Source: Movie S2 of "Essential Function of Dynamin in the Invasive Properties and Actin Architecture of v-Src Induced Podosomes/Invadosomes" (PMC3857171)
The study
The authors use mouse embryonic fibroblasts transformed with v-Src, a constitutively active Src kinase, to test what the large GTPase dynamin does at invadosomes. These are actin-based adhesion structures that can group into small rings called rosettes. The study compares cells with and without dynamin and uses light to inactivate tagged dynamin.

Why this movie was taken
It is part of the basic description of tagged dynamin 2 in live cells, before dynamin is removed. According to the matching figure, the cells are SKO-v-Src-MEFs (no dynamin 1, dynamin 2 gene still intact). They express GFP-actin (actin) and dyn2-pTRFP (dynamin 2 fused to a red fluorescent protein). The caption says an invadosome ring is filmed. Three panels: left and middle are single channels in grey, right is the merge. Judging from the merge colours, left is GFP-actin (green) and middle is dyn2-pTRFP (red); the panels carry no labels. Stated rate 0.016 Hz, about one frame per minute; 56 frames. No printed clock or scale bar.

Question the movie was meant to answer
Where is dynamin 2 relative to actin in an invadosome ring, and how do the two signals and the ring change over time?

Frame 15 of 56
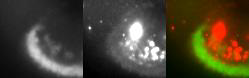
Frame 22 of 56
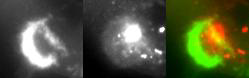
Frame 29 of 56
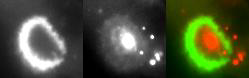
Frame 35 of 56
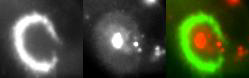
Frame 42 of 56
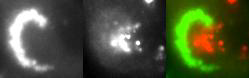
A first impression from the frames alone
The rosette relocates like a polarised body: one arc advances for most of the movie while the opposite wall is lost and rebuilt further forward. Seen: the same arc survives throughout and its outer edge shifts by more than half of the later ring's width. The opposite side breaks (frames 18-19), is replaced by an inner strand (21-30), reopens (32-37), loses its lower tail (41-46), and both ends curl in again (49-56). Outside dynamin spots and the late bright body beyond the ring do not shift the same way, so simple stage drift is unlikely. Established: rosettes expand by outer assembly and inner loss, and can divide and move. Inference: here translocation may work by discarding the rear wall and building a new one inside the old ring, rather than by sliding an intact ring. What fixes the front is unknown; the advance is toward a region dark in both channels, possibly thinner cell periphery.

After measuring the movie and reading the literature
One actin ring advances one-sidedly, rebuilding its rear
In one filmed ring of invasive actin structures, one arc keeps advancing while other parts of the wall break; one new rear wall forms inside the old ring and is later lost, and a second closure has begun but is unfinished when the movie ends.

What cannot be tested comes first. The crop shows one rosette, no cell outline, and only actin and dynamin. Why one side leads, whether it faces the cell edge, and whether myosin or whole-cell movement is involved remain open. Actin flow cannot be told from sliding, because the arc's outer and inner edges move together.

What is seen: one arc survives all 56 frames and its outer edge shifts about 30 px, some 60% of the later ring's width. Most spots outside stay near the same place meanwhile, though one drifts about 7 px partly with the ring, so stage drift is unlikely but not excluded by any fiducial. The dynamin disc moves with the arc, but that measurement leaned on the actin edge.

The lower wall breaks at frames 18-19. Actin puncta are already inside the ring; they become a strand that joins both arc ends by about frame 27. The strand does not follow the front: it shifts about 5 px rearward around frames 22-26, then stays still while the front leaves. It is lost by frame 36. The tail shortens and both ends curl in at 49-56, without closing. So 1 of 2 closures was completed, in 1 rosette. The original opposite wall was mostly outside the crop, so 'repeatedly lost and rebuilt' is not confirmed.

None of 5 other movies shows the cycle. Two are short, but S1 and S9 are long. S10 and S9 shift while closed, which argues that discarding a wall is not required. The paper's Fig 1B shows a ring becoming a crescent and then a smaller ring, but the stills skip the step that matters.

The authors describe outer assembly and inner loss. The nearest work, Kuo 2018, shows rosettes in Src-transformed fibroblasts becoming concave, dividing and moving, with polarised myosin light chain. Division may explain the break here, but the second fragment leaves the crop and later rear loss leaves no visible sister. Osteoclast sealing zones also have stable leading and unstable trailing segments.

What is left as new is small: one instance of an inner strand closing the rear of an advancing arc. Inward folding of the old wall may explain part of it. I call this a new case of a known kind, with the repeating ratchet unsupported.

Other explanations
1. Stage drift: most tracked spots stay near while the front moves; one track (E) moves about 7 px with it. About 5% as the main cause. Whole-cell movement or deformation carrying the front: not testable in the crop; about 20% as a contributor.
2. A distinct repeating locomotion mode by rear discard and rebuild: for, one full cycle plus an unfinished second; against, 0 of 5 movies repeat it, S10 and S9 shift while closed. About 12%.
3. Strand as an independent new rosette nucleating inside the old ring: for, detached puncta at frames 13-17; against, it joins the arc into one ring by about frame 27. About 25% as the origin of the strand.
4. Strand as old wall or curled top hook folding inward: for, hook at frames 5-11; against, the lower old wall is still outside when the strand is already inside (17-19). About 30% for the upper part. One-minute sampling does not separate 3 from 4.
5. Display or focus artefact: gain rise at 9-13 and saturation from about 16 are real, but do not make a separate strand; below 5%.
(3 and 4 concern only the strand's origin and are not exclusive of the others.)

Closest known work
Nearest: PMC5765046 (Kuo 2018, opened). Src-transformed fibroblasts including MEFs: rosettes enlarge, become concave and cleave into daughters; dividing rosettes move farther than non-dividing ones; myosin light chain and actin spikes lie at the convex side, mostly facing the plasma membrane; median 78 min between divisions. Same: moving, non-circular, polarised rosettes renewed after a break. Differs: passages read do not describe a detached inner strand becoming the rear wall, or rear loss without a sister.
PMC5979552 (review, opened): crescent osteoclast sealing zones with stable leading and unstable trailing segments; actin waves turning from ring to arc. Same front/rear asymmetry; other cells, no inner rebuild in passages read.
PMC3827903 (opened): crescent actin rings in trail-forming osteoclasts, fixed cells.
PMC5773524 (opened): invadosome motility in NIH-Src cells, not ring turnover.
PMC3164459 and PMC2262996 (recalled leads) could not be opened, so prior description there is not excluded.
Left as new: at most the detail of one inner-strand rear closure in 1 rosette.

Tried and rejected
Stage drift as main cause: judged unlikely from a check spots, but track E moves about 7 px and track A jumped; the windowed spot search in a check is rejected as a test. Repeated or spliced frames: no identical consecutive frames. Red disc edge as an independent front measure: rejected as independent because its search depended on the actin edge. Continuous rearward spreading of the strand: rejected; one shift of about 5 px around frames 22-26, then stationary. Repeating cycle: not supported (1 of 2 closures; 0 of 5 movies). Wall thickness, intensity and absolute speed not interpreted (saturation; no scale bar). Not run: a positive control for the drift test, drift correction of S10 and S9, tracking of the right-hand fragment (outside the crop).

